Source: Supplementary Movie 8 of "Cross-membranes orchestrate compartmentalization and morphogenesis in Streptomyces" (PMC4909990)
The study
The authors examine membranes inside the vegetative hyphae of Streptomyces, filamentous bacteria that grow as long, branching, multinucleoid threads with infrequent peptidoglycan cross-walls. They use fluorescence microscopy, cryo-electron tomography and photobleaching.

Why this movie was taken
It is a fluorescence recovery after photobleaching (FRAP) experiment on live S. coelicolor M145 constitutively expressing eGFP (green, soluble in the cytosol). Membranes are stained with FM5-95 (red). The sample was also stained with WGA-Alexa 633 (far-red) for cell wall, so that membranes without cell wall could be targeted; it is unclear whether that channel is displayed. Single panel. White arrowheads mark the bleached areas; red and green arrowheads mark positions chosen by the authors next to them. The printed clock runs from -15.75 to 138.60 s over 50 frames, about 3.15 s apart; bleaching is presumably near time zero. Scale bar 5 µm.

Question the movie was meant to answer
After part of a hypha is bleached, what happens to GFP fluorescence there and in the neighbouring segments, on either side of membrane-stained positions that lack cell wall?

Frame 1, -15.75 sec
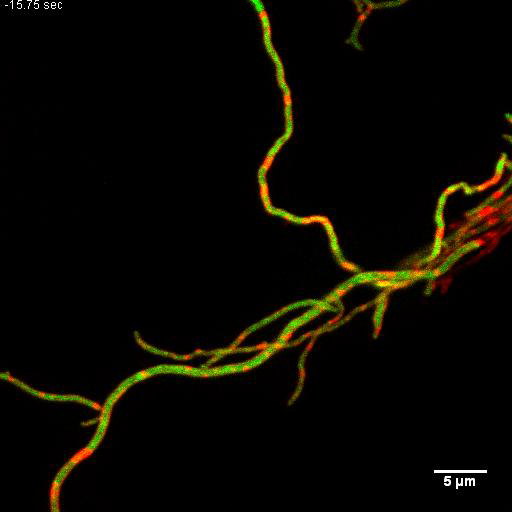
Streptomyces coelicolor grows as branching hyphae whose long compartments share cytoplasm among many chromosomes, with only occasional peptidoglycan cross-walls dividing them. Soluble eGFP reports the cytosol here, filling the main hypha and its thin side branches. FM5-95 reports membrane: besides a thin outline along the envelope, it stains intense patches every few micrometres, some spanning the hyphal width. Several look poor in GFP, as if stacked or folded membrane displaces cytosol, though strong dye signal in the overlay could also mask it. Which patches lack wall cannot be judged from these two signals.

The experiment asks whether such membranes seal the cytoplasm. In other bacteria, free GFP diffuses at several square micrometres per second, so an open hypha should even out over a few micrometres within seconds, the bleached stretch gaining signal as its neighbours lose it. A sealed barrier would hold a sharp step in GFP; a leaky one would let it fade slowly. New GFP synthesis and maturation are probably too slow to contribute much in two minutes.

The hyphae are still unbleached, and GFP runs along them without any long dark gap. Their brightness varies, probably with thickness, focus and expression. Strands in the dense bundle with FM5-95 but little GFP may be dead or lysed.

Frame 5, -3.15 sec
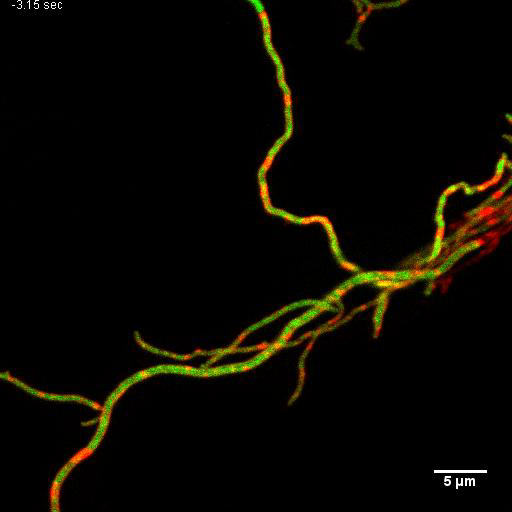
The hyphae hold a steady state through these last 12.6 seconds before the expected bleach. GFP keeps the same distribution along the main hypha and its branches, with only pixel-level flicker and no obvious loss, so scanning alone is bleaching it little. That steadiness does not mean the protein is still: molecules can be exchanging rapidly along the cytoplasm, or be confined within separate stretches, and both would look the same until one stretch is marked by bleaching.

The FM5-95-rich membranes also stay where they were, including the broad patches on the thick hypha and the thin winding one. On this timescale they behave as fixed structures rather than drifting vesicles, probably anchored or simply too large to move far, so a later step in GFP can be matched to a particular patch. No tip visibly advances, as expected, since Streptomyces tips typically extend only micrometres per hour.

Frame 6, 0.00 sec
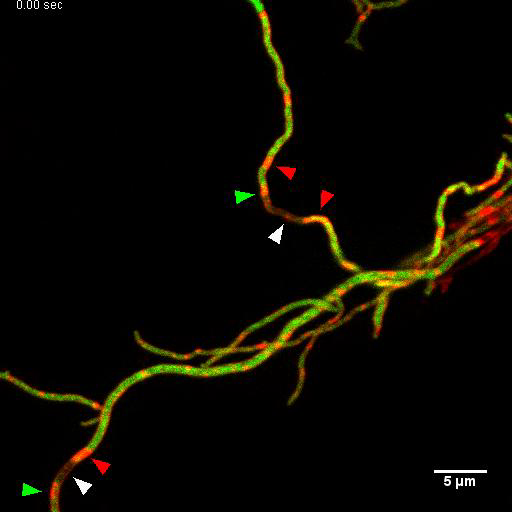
Bleaching has destroyed most eGFP fluorescence in two hyphae, along about 5 µm of the thin winding one and 3 µm of the thick one, leaving roughly a fifth to a quarter of the earlier signal. The protein is presumably still there but dark, so most bright GFP can now return only by moving in from neighbouring cytoplasm. Both hyphae keep their shape. FM5-95 also loses about a third of its signal in the dark zones but still outlines the envelope, so this is loss of fluorophore rather than lysis.

On the winding hypha, GFP is undimmed beyond the patch toward the main hypha and in the short segment between the two patches on the other side. On the thick one, it is undimmed beyond the broad patch, but the stretch past the smaller patch, toward the edge of view, has already lost about a fifth. That early loss could be rapid exchange during bleaching or the fringe of the laser spot.

The sharper steps coincide with membrane, as a diffusion barrier would predict, but the laser edge could produce the same pattern. Open connections should refill the dark stretch within seconds, whereas sealed ones should keep the step.

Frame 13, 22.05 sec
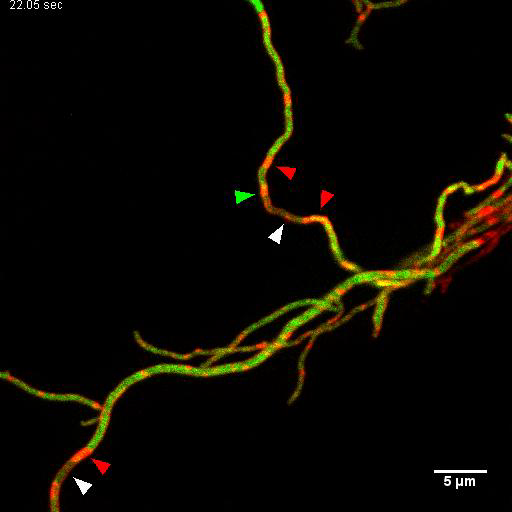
The membrane-marked positions are slowing eGFP, so the cytoplasm on their two sides is not mixing freely. After 22 seconds the bleached stretch of the thick hypha has doubled to about half its pre-bleach GFP, while the winding one has risen from about a fifth to just over a third. GFP stays bright just beyond the broad patch on the thick hypha and beyond the patch toward the main hypha on the winding one. Free diffusion should have blurred such steps within seconds, so the laser edge alone no longer explains them.

The recovery probably includes leakage through the opposite, less complete boundary. On the winding hypha the short segment between the two patches has fallen by about a tenth, roughly twice the loss in the segment beyond it, and the bleached stretch is still brightest toward that side. That gradient is surprising for free protein in open cytoplasm, so the small membrane foci within the stretch may hinder movement too. Some eGFP returning from a reversible dark state could add to this early rise. These signals do not show whether cross-wall accompanies the membrane at any boundary.

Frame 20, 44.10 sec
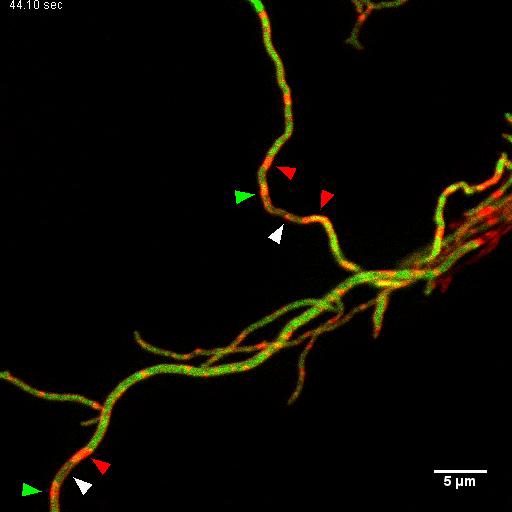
The two bleached stretches now part ways. The thick hypha keeps filling, from about half to 62% of its pre-bleach GFP, while the winding one creeps only from 35 to 41%. The thick stretch is brightest toward the smaller patch at the edge of view, so its GFP probably enters from there. The step at the broad patch is shrinking as the dark side fills, and the cytoplasm beyond the patch does not dim, so it is not an evident donor.

On the winding hypha, the patch toward the main hypha still holds a sharp step, with bright cytoplasm beyond it. The short segment on the other side has fallen to about 80% of its starting GFP, yet remains about twice as bright, relative to its start, as the bleached stretch. Slow loss across the patch between them would do this, and recovery from a dark state would not dim that neighbour. However, the segment beyond has also fallen to about 89%, so part of the dimming is general loss to scanning or focus, or a leak there too.

If the leak is real, the connection is probably very narrow, such as a small gap in the membrane, because a wide one would have finished by now. Similar FM5-95 staining at leaky and tight positions suggests that dye brightness does not predict permeability.

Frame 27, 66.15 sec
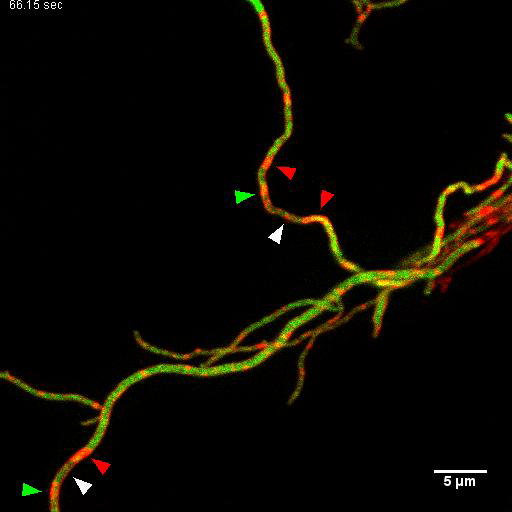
One boundary stays tight a minute after bleaching: on the winding hypha, GFP beyond the patch toward the main hypha is as bright as before, directly next to a stretch at less than half its starting level. Open cytoplasm would mix over about 5 µm in seconds, so this position slows eGFP exchange by at least ten-fold, and possibly blocks it.

The thick hypha is still recovering, from 62 to 71% of its pre-bleach GFP, and the stretch past its smaller patch brightens with it. Those neighbours are probably joined through that patch and refilled from cytoplasm out of view. A clear step remains at the broad patch, smaller than before.

The winding stretch gains less, from 41 to 46%, and the short segment continues down to about 75%. The two are converging but are not equal. The fluorescence lost from the short segment since bleaching covers only about a third of what the bleached stretch has gained, so it cannot be the only source. More eGFP may have seeped in from beyond the outer patch, where GFP has also dimmed slightly more than farther along the hypha, or returned from a dark state.

The FM5-95-stained patches keep their positions, so the barriers show no visible opening or closing.

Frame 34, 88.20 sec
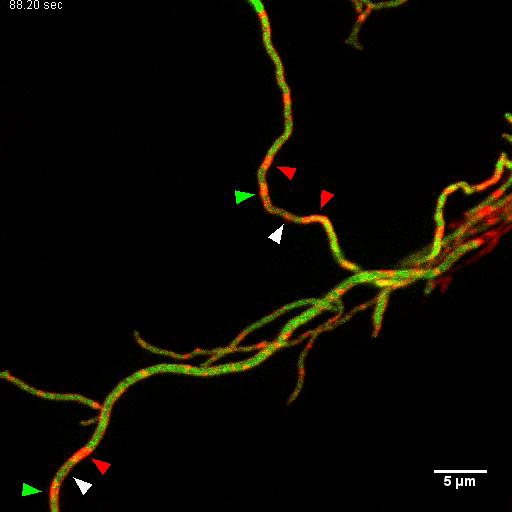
The two hyphae now behave differently. The winding stretch has stopped gaining GFP, holding at about 46% of its starting level, and the cytoplasm beyond the patch toward the main hypha stays fully bright. This plateau is informative, because any appreciable leak at that patch would keep refilling the darker side, so the halt argues for near-complete closure there, with a slower leak still possible.

The short segment on its other side has also stopped falling, at about 75%. The two have not equalised, so exchange through the patch between them is either very slow now or balanced by gradual dimming of the whole hypha, which scanning could cause.

The thick hypha has not settled. Its bleached stretch climbs further, from 71 to 83%, and the stretch past its smaller patch has regained its original brightness. Membrane there clearly impedes eGFP but lets it through over a minute or more, probably from a reserve out of view. FM5-95 brightens a little in the same place, so a small part of the gain could be focus.

The FM5-95-rich membranes stay in place, so the barriers probably reflect lasting membrane architecture rather than brief closures.

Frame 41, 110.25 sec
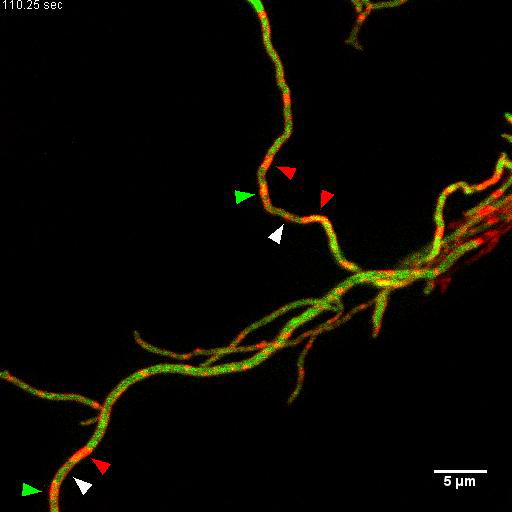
The thick hypha keeps refilling, its bleached stretch reaching about 90% of its pre-bleach GFP. The contrast across the broad patch is back to what it was before bleaching, when GFP was already somewhat lower on this side. The cytoplasm beyond that patch has dimmed no more than the hypha farther away, so the supply still probably comes through the smaller patch from out of view. The broad patch may be closed, but this hypha no longer offers a step to test it.

The winding stretch rises only slightly, to about half its starting GFP. Beyond the patch toward the main hypha there is still no loss. Nearly two minutes is long enough for free eGFP to spread tens of micrometres along open cytoplasm, so exchange through that position probably takes many minutes. Light damage that immobilised protein could also leave a lasting dark stretch, but would not by itself explain a step that ends at membrane.

If such a barrier also stops other proteins, neighbouring stretches could keep different cytoplasmic contents or limit the spread of damage. That is a guess about function, and these signals still cannot show whether cross-wall is present.

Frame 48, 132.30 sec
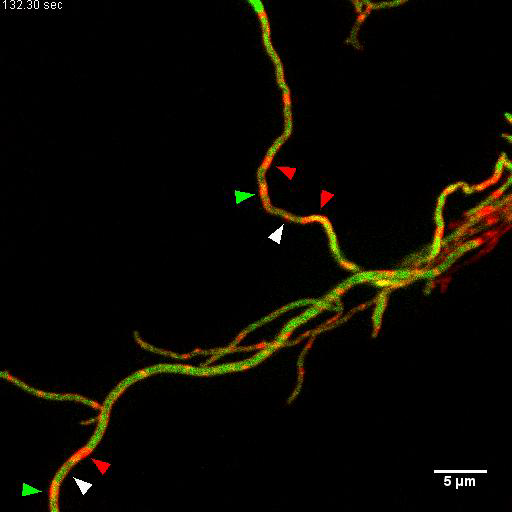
The thick hypha has regained about its original GFP in the bleached stretch, so its cytoplasm is connected to a source of bright eGFP even though filling took about two minutes rather than seconds. The stretch past the smaller patch has brightened alongside, a little above its starting level. FM5-95 is also slightly up, so focus helps, but relative to that neighbour the bleached stretch still reaches about 90%.

The winding stretch stays at about half its starting GFP, beside cytoplasm that has lost none across the patch toward the main hypha. That boundary is still not passing eGFP in any amount visible here. On the other side, the short segment and the segment beyond it have both drifted down to about 70%, so GFP no longer distinguishes them. The authors mark the patch between those two as they mark the tight one, but general dimming, or a slow leak, leaves its closure undecided in these frames.

One hypha therefore has at least one tight boundary, and another has one that eGFP probably crosses slowly. The leaky membrane may be incompletely closed, whereas the tight one probably spans the whole hypha. Proving that, and whether wall is absent, needs the cryo-tomography and the wall stain.

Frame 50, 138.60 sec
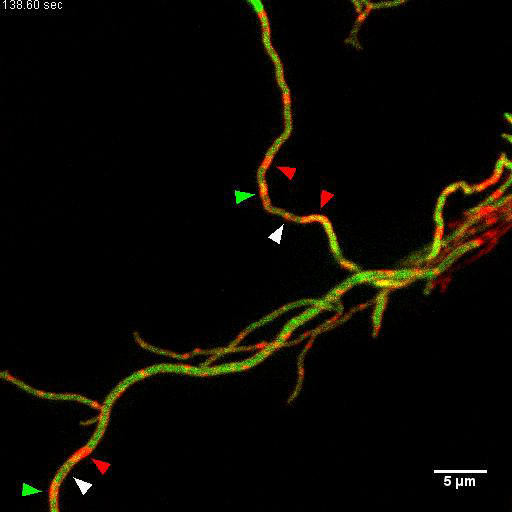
The recording ends with the two hyphae in different states, and the last 6 seconds change neither beyond frame-to-frame flicker. The thick hypha's bleached stretch is back to about its original GFP, so its cytoplasm has exchanged with a neighbour. The winding hypha's stretch is still at about half, and the step at the patch toward the main hypha persists although free eGFP would cross 5 µm of open cytoplasm in seconds. Both hyphae also keep their outline, so the bleaching caused no visible lysis.

Taken together, the movie supports one boundary closed, or nearly so, to eGFP for more than two minutes, and others that delay it without stopping it. On the winding hypha, the leak into the short segment is less certain than the seal, because the cytoplasm farther along dims as well and the short segment's loss is too small to explain all the recovery. On the thick hypha, the route through the smaller patch is inferred, since the source lies out of view.

A barrier to a protein of about 27 kDa need not stop ions or metabolites, and whether these barriers are membrane alone remains for the wall stain and cryo-tomography.

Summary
Streptomyces hyphae are long multinucleoid threads, and here FM5-95-rich membranes slow or stop eGFP moving between stretches a few micrometres long. Before bleaching (-15.75 to -3.15 s), eGFP filled the hyphae steadily and the membrane patches stayed in place. At 0 s, bleaching left about a fifth of the GFP along 5 µm of the thin winding hypha and a quarter along 3 µm of the thick one. Open cytoplasm should have evened out within seconds. Instead, the two hyphae recovered slowly and differently. The thick one rose almost steadily, to about 51% at 22 s, 71% at 66 s and 90% at 110 s, and regained its starting level by the end, although a slight focus change may have added to this. The winding one reached 35% at 22 s and 46% at 66 s, then levelled off near 51%. Beyond its patch toward the main hypha, eGFP did not dim in 138.60 s. On its other side, the short segment fell to about 80% by 44 s, and the cytoplasm farther along also dimmed, more slowly. The membranes therefore seem to form stable boundaries that differ in permeability, from nearly closed to slowly leaky.

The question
The movie answers this partly. The clearest barrier is the red-arrowhead patch on the winding hypha toward the main hypha: a sharp GFP step lasts to the end and the bright side loses nothing. At the other red arrowhead on that hypha, closure is not shown, because by the end the segments on both sides have dimmed alike. At the thick hypha's red arrowhead, a step persists for over a minute, but by about 110 s the contrast is back to its pre-bleach value. The cytoplasm beyond it dims no more than the hypha farther away, so the refill probably came across the green-arrowhead patch from out of view. Across the winding hypha's green arrowhead, the early dimming of the neighbour suggests slow exchange, but its loss covers only about a third of the gain. In the paper's Supplementary Movie 7, a bleached tip compartment brightens slightly in the first 17 s and then fades, so return from a dark state might explain early recovery but probably not the later rise here. Absence of cell wall cannot be checked in these signals.

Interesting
1. Tight and leaky boundaries stain similarly with FM5-95. Leaky ones might be unfinished membranes or have small gaps; if a cross-wall is present, septal junctions are another route, since 9 nm channels are seen in some S. albus vegetative septa [PMC7541840]. Confidence in the difference is moderate, and in its cause low. Repeated FRAP at the same site over hours, followed by correlative cryo-tomography, could test whether leaky boundaries later close.

2. Near the far end of the winding hypha, away from the main hypha, eGFP looks brighter beyond a membrane patch than before it, already at -15.75 s and still at 138.60 s. Neighbouring compartments might keep different protein levels without any bleaching. Confidence is low, since focus or thickness could contribute and the brighter side is close to saturation. Z-stacks normalised to a second cytosolic marker, with FRAP across that patch, would test it.

3. Strands in the dense bundle have strong FM5-95 but little eGFP, near bright hyphae. They may be dead, with boundaries protecting living neighbours. Confidence is low: continuity is not visible, and GFP in much of the bundle brightens late as focus shifts. Others saw cross-membrane-like structures only in hyphae with signs of lysis and argue that they arise during cell death [PMC5680176], whereas another study finds them as frequent permeability barriers in young hyphae [PMC4990651]. Viability staining before FRAP, and laser-puncturing one compartment while watching eGFP next door, would test it.

